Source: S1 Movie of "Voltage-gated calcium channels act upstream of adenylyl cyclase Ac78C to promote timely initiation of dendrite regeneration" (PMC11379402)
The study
The authors use a pulsed UV laser to sever axons or dendrites of sensory neurons in living, unanaesthetised third-instar Drosophila larvae, and ask whether calcium and cAMP take part in the response to dendrite injury.

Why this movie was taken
It is a representative example from the basic description of injury in control ddaC (class IV, nociceptive) neurons. The neuron expresses the calcium sensor GCaMP6f (shown in grey, brighter when calcium rises). The view is centred on the cell body. The caption says the cut was on the dendrite at left, out of frame. It is a single focal plane on a widefield microscope, about 3 frames per second; the printed clock runs from 0 to 59 sec. Whether 0 sec is exactly the moment of the cut is not stated. Scale bar 10 µm. The paper's main text assigns this movie number to axon injury, but the caption says dendrite, which is followed here.

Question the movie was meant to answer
Does calcium in the cell body change after a dendrite is cut, and if so when, where and for how long?

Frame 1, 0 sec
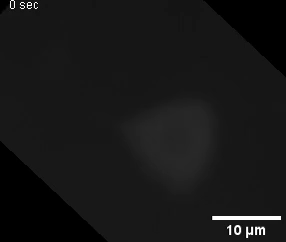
The ddaC cell body is at low calcium in this frame, close to what a resting neuron would show: GCaMP6f in the soma is only slightly brighter than the surrounding tissue. ddaC is a class IV nociceptor of the larval body wall. Its branched dendrites spread beneath the epidermis and detect harmful heat, force and light, and its single axon carries spikes to the ventral nerve cord. The soma, a little over 10 µm across, narrows at its corners, probably where neurites leave it, including one pointing toward the injured side. Its slightly dimmer centre is probably the nucleus, from which GCaMP is largely excluded.

In neurons generally, pumps and exchangers keep cytosolic calcium thousands of times below the level outside, so a torn membrane lets calcium pour in. Severing a dendrite also depolarises the cell, and that could open voltage-gated calcium channels far from the wound. The experiment asks whether any of this reaches the soma. A wave entering from the cut dendrite would suggest diffusion or regenerative spread, whereas a near-simultaneous rise throughout the soma would favour electrical spread. Because the cut's timing relative to 0 sec is not given, this low level may be a pre-injury baseline or the interval before a response arrives.

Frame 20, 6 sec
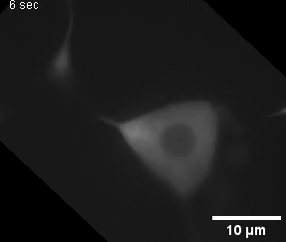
Calcium surges through the ddaC neuron between 5 and 6 sec, and the neurites lead the soma. GCaMP6f stays flat near baseline until about 5 sec; the neurite on the injured side then brightens about a third of a second before the soma does. One frame later that neurite and the one beyond the soma are both close to their first peak, while the soma has made only about a tenth of its eventual rise. By 6 sec the cytoplasm is filling around a round, dark nucleus, which supports the earlier identification. Sharper edges suggest a focus shift too, but that cannot explain a rise in total signal.

A neurite on the far side cannot have received its calcium by diffusion through a soma that is still dim, so depolarisation opening voltage-gated channels along the cell is the more likely route. Thin processes, with much membrane per volume, would fill first. In other class IV neurons a laser hit on one dendrite raises calcium on opposite sides of the soma within about 100 ms, and knocking down the L-type subunit Ca-α1D shrinks the response (PMC8390926). Within the soma the corner facing the injured dendrite is brightest, so calcium may also be entering or being released there first. The abrupt onset probably means the cut came shortly before 6 sec, although a delayed response remains possible.

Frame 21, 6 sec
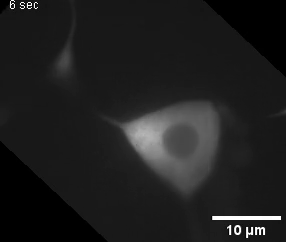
Calcium is still climbing in the ddaC soma about a third of a second later, and the rise is uneven. GCaMP6f brightens most in the cytoplasm between the injury-facing corner and the nucleus, by about 80 per cent, and the high-calcium zone now reaches the nuclear edge, while the far side gains only about a quarter. Greater thickness would scale the whole soma's signal by a similar factor, so geometry cannot by itself explain this growing difference.

The neurites have already stopped rising: the injured-side segment holds level and the one beyond the soma dims. Depolarisation may therefore have started the rise everywhere, with a local source now adding calcium on this side of the soma. ER release is a plausible candidate, as are denser channel entry near the process base and calcium arriving along the dendrite, which lit up before the soma; no moving front can be followed along it, because part of it lies out of focus. GCaMP6f's steep calcium response could exaggerate the difference. The nucleus gains proportionally more than the far cytoplasm, either because calcium is entering it or because bright cytoplasm lies above and below it.

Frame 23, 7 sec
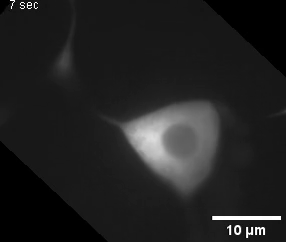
Calcium is now spreading through the ddaC soma from the injury-facing side, around the nucleus. Over about two-thirds of a second the high-GCaMP6f zone extends along both flanks of the nucleus, furthest along the lower one, while the far side rises later and remains dimmer. This graded advance covers only a few micrometres, slow enough for buffered diffusion from a one-sided source, perhaps helped by ER release; the movie cannot separate these. It contrasts with the earlier, nearly simultaneous brightening of neurites on both sides, so a fast electrical phase seems to be followed by slower spread inside the soma.

The neurite segment on the injured side dims slightly while the soma still climbs, as expected for a neurite that peaked first. Thin processes have more membrane per volume and can clear calcium faster. The nucleus brightens clearly and fairly evenly, consistent with calcium entering through nuclear pores and reaching a little sensor inside, although out-of-focus cytoplasm still contributes.

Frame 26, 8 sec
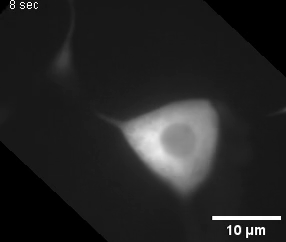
Calcium is evening out across the ddaC soma as the far side catches up. Over about a second, GCaMP6f brightens by about 40 per cent beneath and beyond the nucleus and toward the lower corner, while the injury-facing cytoplasm, still the brightest part, has nearly levelled off. Because that side does not dim as the rest gains, simple redistribution is probably not the whole story: calcium may still be entering or leaving the ER. A sensor nearing saturation on the bright side could hide a fall there, however, and make the gradient look flatter than it is.

The nucleus keeps brightening steadily, proportionally at least as much as the far cytoplasm. That fits calcium entering through nuclear pores, where it could influence transcription, but bright cytoplasm above and below the nucleus would add a similar rise.

The neurite segment on the injured side dims further, while the one beyond the soma stays about level. Faster clearance in thin processes could account for the first, although a small focus change could contribute.

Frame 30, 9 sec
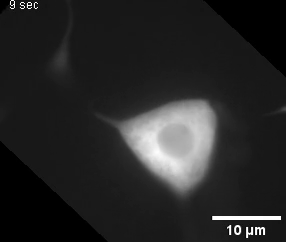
Calcium in the ddaC soma is approaching a uniform high level, about three to four seconds after the rise began. GCaMP6f in the injury-facing cytoplasm has almost stopped brightening, while the cytoplasm beneath and beyond the nucleus and toward the lower corner keeps climbing steadily, so the early one-sided gradient is now shallow. GCaMP6f typically responds within a fraction of a second, so this slow rise probably reflects calcium still spreading, entering or leaving the ER rather than sensor lag. Near-saturation on the brighter side could still exaggerate the evening-out.

The nucleus gains about as much, in proportion, as the cytoplasm around it and stays nearly even inside. That fits continued calcium entry through nuclear pores, with out-of-focus cytoplasm adding some signal. Small dark patches in the cytoplasm are probably organelles that exclude the sensor.

The injured-side neurite keeps losing calcium while the soma gains, so whatever sustains the rise appears to act mainly in the soma, or this neurite clears calcium faster. The segment beyond the soma brightens again, which could be a modest second rise there or a change of focus.

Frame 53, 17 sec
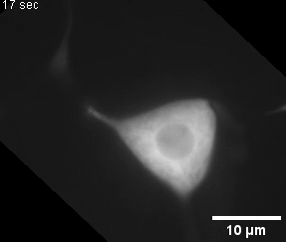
Calcium in the ddaC soma has passed its peak and is falling slowly. GCaMP6f tops out at about 9 sec in the injury-facing cytoplasm, which rose first, and at about 10 sec beyond the nucleus, then declines gradually. Since 9 sec the injury-facing region has lost about 17 per cent and the cytoplasm beneath and beyond the nucleus only 6 to 7 per cent, leaving the soma more even. Removal probably now exceeds entry and release, as membrane pumps and exchangers, the ER pump SERCA and mitochondria take calcium out of the cytosol. The sensor is still far above baseline at 17 sec, so recovery is much slower than the rise; lingering entry could contribute, and some bleaching is possible.

The nucleus peaks with the far cytoplasm and then falls by the same proportion, so it does not visibly lag the cytoplasm next to it. Rapid exchange through the pores would do this, but so would out-of-focus cytoplasm supplying much of the nuclear signal.

The process base facing the injury brightens from about 11 sec and doubles by 13 sec, while the more distant segment on that side keeps fading. It starts in the same frame as a small drop in soma signal, so a focus shift probably explains it; a second calcium influx through this dendrite is possible but weakly supported.

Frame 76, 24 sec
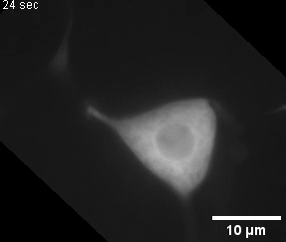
The ddaC soma continues to clear calcium slowly and without a break. GCaMP6f falls by about 15 to 17 per cent between 17 and 24 sec in every part of the soma, so the cell body now loses calcium almost uniformly, and the earlier regional differences are gone. No second surge or travelling wave interrupts the decline, which argues against repeated firing strong enough to reload the soma.

The nucleus dims in step with the cytoplasm, as expected if calcium equilibrates through the pores faster than the cell clears it. Out-of-focus cytoplasmic signal would look the same. The process base facing the injury is the exception and holds its brightness; continuing entry or slower clearance there could do this, but so could its slow move into focus.

Calcium remains far above baseline some 15 seconds after the peak. GCaMP6f itself typically decays within a second or so (its calcium dissociates at roughly 1 to 5 per second at 20 °C; PMC5138832), so slow removal or lingering entry is more likely than sensor lag; bleaching could account for part of the fall.

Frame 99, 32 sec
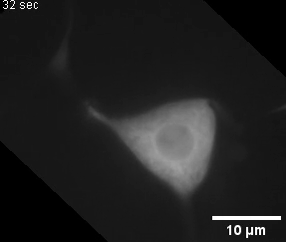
The ddaC soma keeps clearing calcium at a slow, steady pace, with no new surge. GCaMP6f dims by about 13 to 17 per cent between 24 and 32 sec in all parts of the soma, so the pattern no longer changes. The early gradient toward the injury is gone: the region that rose first is now slightly dimmer than the cytoplasm beneath the nucleus, in about the proportion it showed at rest. The remaining differences therefore probably reflect how thick the cell is and where the sensor sits, rather than calcium being lower on one side. A large, continuing inflow from the injured dendrite should keep that side of the soma brighter, so this points toward slow removal, although a modest inflow that mixes quickly would not show.

The nucleus dims along with the cytoplasm, and its contrast changes little, as expected if calcium equilibrates through the pores faster than the cell clears it; shared bleaching or out-of-focus light could add to this parallel fall. The process base facing the injury fades a little less than the soma, and the distant injured-side segment barely changes.

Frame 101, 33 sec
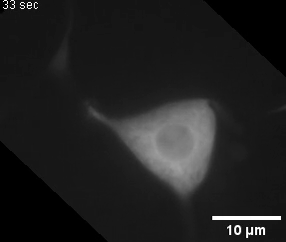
The ddaC soma does not visibly change its behaviour over this interval of under a second. GCaMP6f dims at most slightly across the cytoplasm and nucleus, no more than the slow clearance already under way would predict, and the nucleus, the cytoplasm beneath it and the process base facing the injury keep their relative brightness.

This steadiness fits a cell whose calcium is falling over tens of seconds, with no sudden new entry or ER release large enough to register. Single spikes cannot be ruled out, because a small calcium step may be hard to see on this raised background in a widefield soma signal. The soma also keeps its outline, without swelling or blebbing, so the lasting calcium elevation has not visibly disrupted the cell body. This says little about whether the cut dendrite has resealed, since a soma could keep its shape while a distant cut end remained open.

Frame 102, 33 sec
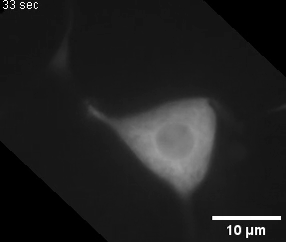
The ddaC soma shows no visible change in calcium over this fraction of a second. GCaMP6f keeps the same level and pattern, still brightest in the cytoplasm beneath the nucleus, with the nucleus dimmer and the process base facing the injury unchanged. The soma's upper edge shifts very slightly, probably because the unanaesthetised larva moves or the focus drifts.

Such stability is expected if clearance takes tens of seconds: entry and release from stores only slightly lag removal by pumps, exchangers and organelles, or removal itself is slow, so the net loss between neighbouring frames is too small to see. The flat signal also gives no sign of a fresh calcium surge entering from either side.

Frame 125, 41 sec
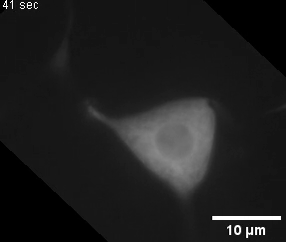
The ddaC soma keeps clearing calcium slowly, and over these eight seconds the loss is large enough to see. GCaMP6f dims gradually throughout the cytoplasm and nucleus, without a pause or surge. The cytoplasm beneath the nucleus stays brightest, so the pattern hardly changes while the level drops. The process base facing the injury and the more distant neurite segment also fade slightly. Such a shared decline fits calcium that is well mixed through the soma and removed across the whole cell, though bleaching would also dim everything together.

The soma is still far above baseline about 30 seconds after its peak. In other neurons, mitochondria that absorb a large calcium load release it slowly, prolonging the tail; that could be happening here, and GCaMP6f itself buffers calcium and may slow recovery. A lasting elevation could give calcium–calmodulin time to act on targets such as calcium-sensitive adenylyl cyclases, a possible link to cAMP that this sensor cannot report.

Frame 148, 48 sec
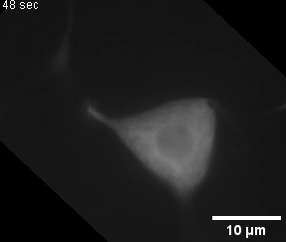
The ddaC soma is still clearing calcium slowly, now more than 40 seconds after the rise began. GCaMP6f dims smoothly and by a similar proportion in cytoplasm and nucleus, with no step or new surge, while the cytoplasm beneath the nucleus stays brightest. The lower corner and the neurite leaving it also fade, whereas the process base facing the injury changes less, perhaps because of a small focus difference.

The shared decline fits nuclear and cytosolic calcium staying close to balance through the pores while pumps, exchangers and organelles lower the whole pool. Bleaching remains a rival: the flat signal before the surge does not exclude it, because calcium-free GCaMP absorbs little blue light and would bleach less. If bleaching contributes, true calcium is falling even more slowly than it appears. Either way, the soma's elevation long outlasts the few-second rise, so a brief trigger at the dendrite could leave a much longer signal in the cell body.

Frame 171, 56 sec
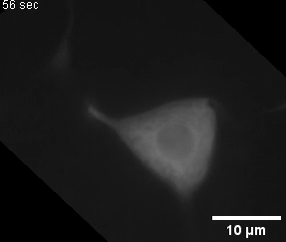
The ddaC soma has still not finished clearing its calcium near the end of the movie, about 50 seconds after the rise began. GCaMP6f dims smoothly between 48 and 56 sec, by a similar proportion in the cytoplasm and nucleus, and remains well above the level before the surge. The process base facing the injury now fades too, by about a tenth, but since 24 sec it has lost only about a quarter of its signal while the soma has lost more than 40 per cent. Calcium may therefore be held or still entering near the base of the injured dendrite, although a drift that keeps bringing this process into focus would look the same.

The cell body itself appears to behave as one slowly emptying pool. The sensor reports only the net change, so slow pumping and uptake, continuing leak and release from stores cannot be told apart, and bleaching may exaggerate the fall. For the question asked, this neuron shows one soma-wide calcium transient that rises within seconds, probably reaches the nucleus and is still present now. That leaves tens of seconds for calcium-sensitive enzymes to respond, but this single movie cannot show whether they do.

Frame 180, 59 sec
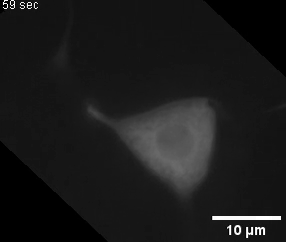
The ddaC soma is still slowly losing calcium when the recording ends. GCaMP6f dims by about 4 per cent over these three seconds, in cytoplasm and nucleus alike, and the cytoplasm beneath the nucleus remains brightest. About a third of the peak rise is left. There is no new surge, and the process base facing the injury holds level without a renewed rise, so nothing suggests a fresh burst of calcium from the cut dendrite.

Bleaching probably contributes to the fall, because the tissue around the cell ends slightly dimmer than it began; true calcium may then be falling even more slowly than it appears. The soma keeps its outline and a distinct nucleus, so it tolerates nearly a minute of raised calcium without visible damage. Full recovery must come later, if it comes at all, and this movie cannot time it.

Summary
The ddaC neuron normally keeps cytosolic calcium very low, so membrane injury or depolarisation can raise it quickly. GCaMP6f stays near baseline until about 5 sec. The neurite on the injured side then brightens about a third of a second before the soma, and the neurite beyond the soma nears its first peak while the soma is only beginning to rise. Electrical spread opening voltage-gated channels could explain this wide, fast onset, but the movie does not show the route. Within the soma, calcium is highest on the injury-facing side, then crosses to the far cytoplasm, reaching half of the rise there a little over a second later, possibly by diffusion helped by ER release. The nucleus brightens too, probably as calcium enters through its pores. The soma peaks at about 9 to 10 sec and then declines smoothly and almost uniformly, with no second surge. Pumps, exchangers, the ER and mitochondria probably remove the calcium, although bleaching may add to the dimming. Half of the rise remains at about 41 sec and about a third at 59 sec, with the soma's shape intact.

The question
Partly. In this neuron, somatic calcium clearly rises: 0 sec shows the low level, 8 sec the strong, one-sided rise, and 24, 41 and 59 sec the slow decline. The rise begins between 5 and 6 sec, involves the whole soma and probably the nucleus, and lasts more than 50 seconds; its end is not recorded. Sharper focus at onset cannot account for the size or continued growth of the signal. The delay after injury remains unknown because the cut is neither visible nor timed. One cell without a mock-laser control cannot prove that severing caused the rise, since class IV neurons also respond to short-wavelength light and heat (PMC4786431). Two findings favour injury: in the study's axon-cut example the soma rises first at its axon end, and in other class IV neurons laser damage beside a dendrite, without hitting it, raises calcium in the axon but not in the dendrites or soma (PMC8390926).

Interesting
1. Somatic calcium rises first on the injury-facing side, and this gradient fades within about five seconds, leaving roughly the resting pattern of brightness. The study's axon-cut example and its Ca-α1D knockdown dendrite-cut example also start at the injured side, so the source probably depends on where the cut is. I am fairly sure of the pattern but unsure whether calcium enters or is released there. Fast confocal imaging with a calcium-insensitive reference, cuts on different branches, and channel or ryanodine/IP3 receptor knockdown would test it.

2. The nucleus reaches half of its rise about a second after the injury-facing cytoplasm, then peaks and declines with the cytoplasm beside it. Exchange through pores could pass the injury signal to transcription. I am only moderately sure, because out-of-focus cytoplasm could produce the same course. A nucleus-targeted sensor imaged confocally would settle this.

3. The injured-side neurite peaks first and dims while the soma is still rising, yet the process base near the soma brightens from about 11 sec and then fades more slowly than the soma. Distal calcium may clear faster, and calcium may linger or keep entering at the base. I am sure that the neurite leads, but not of the base, given focus changes. Volumetric two-colour imaging, with SERCA or mitochondrial uptake knocked down, could separate clearance from sustained entry or release.

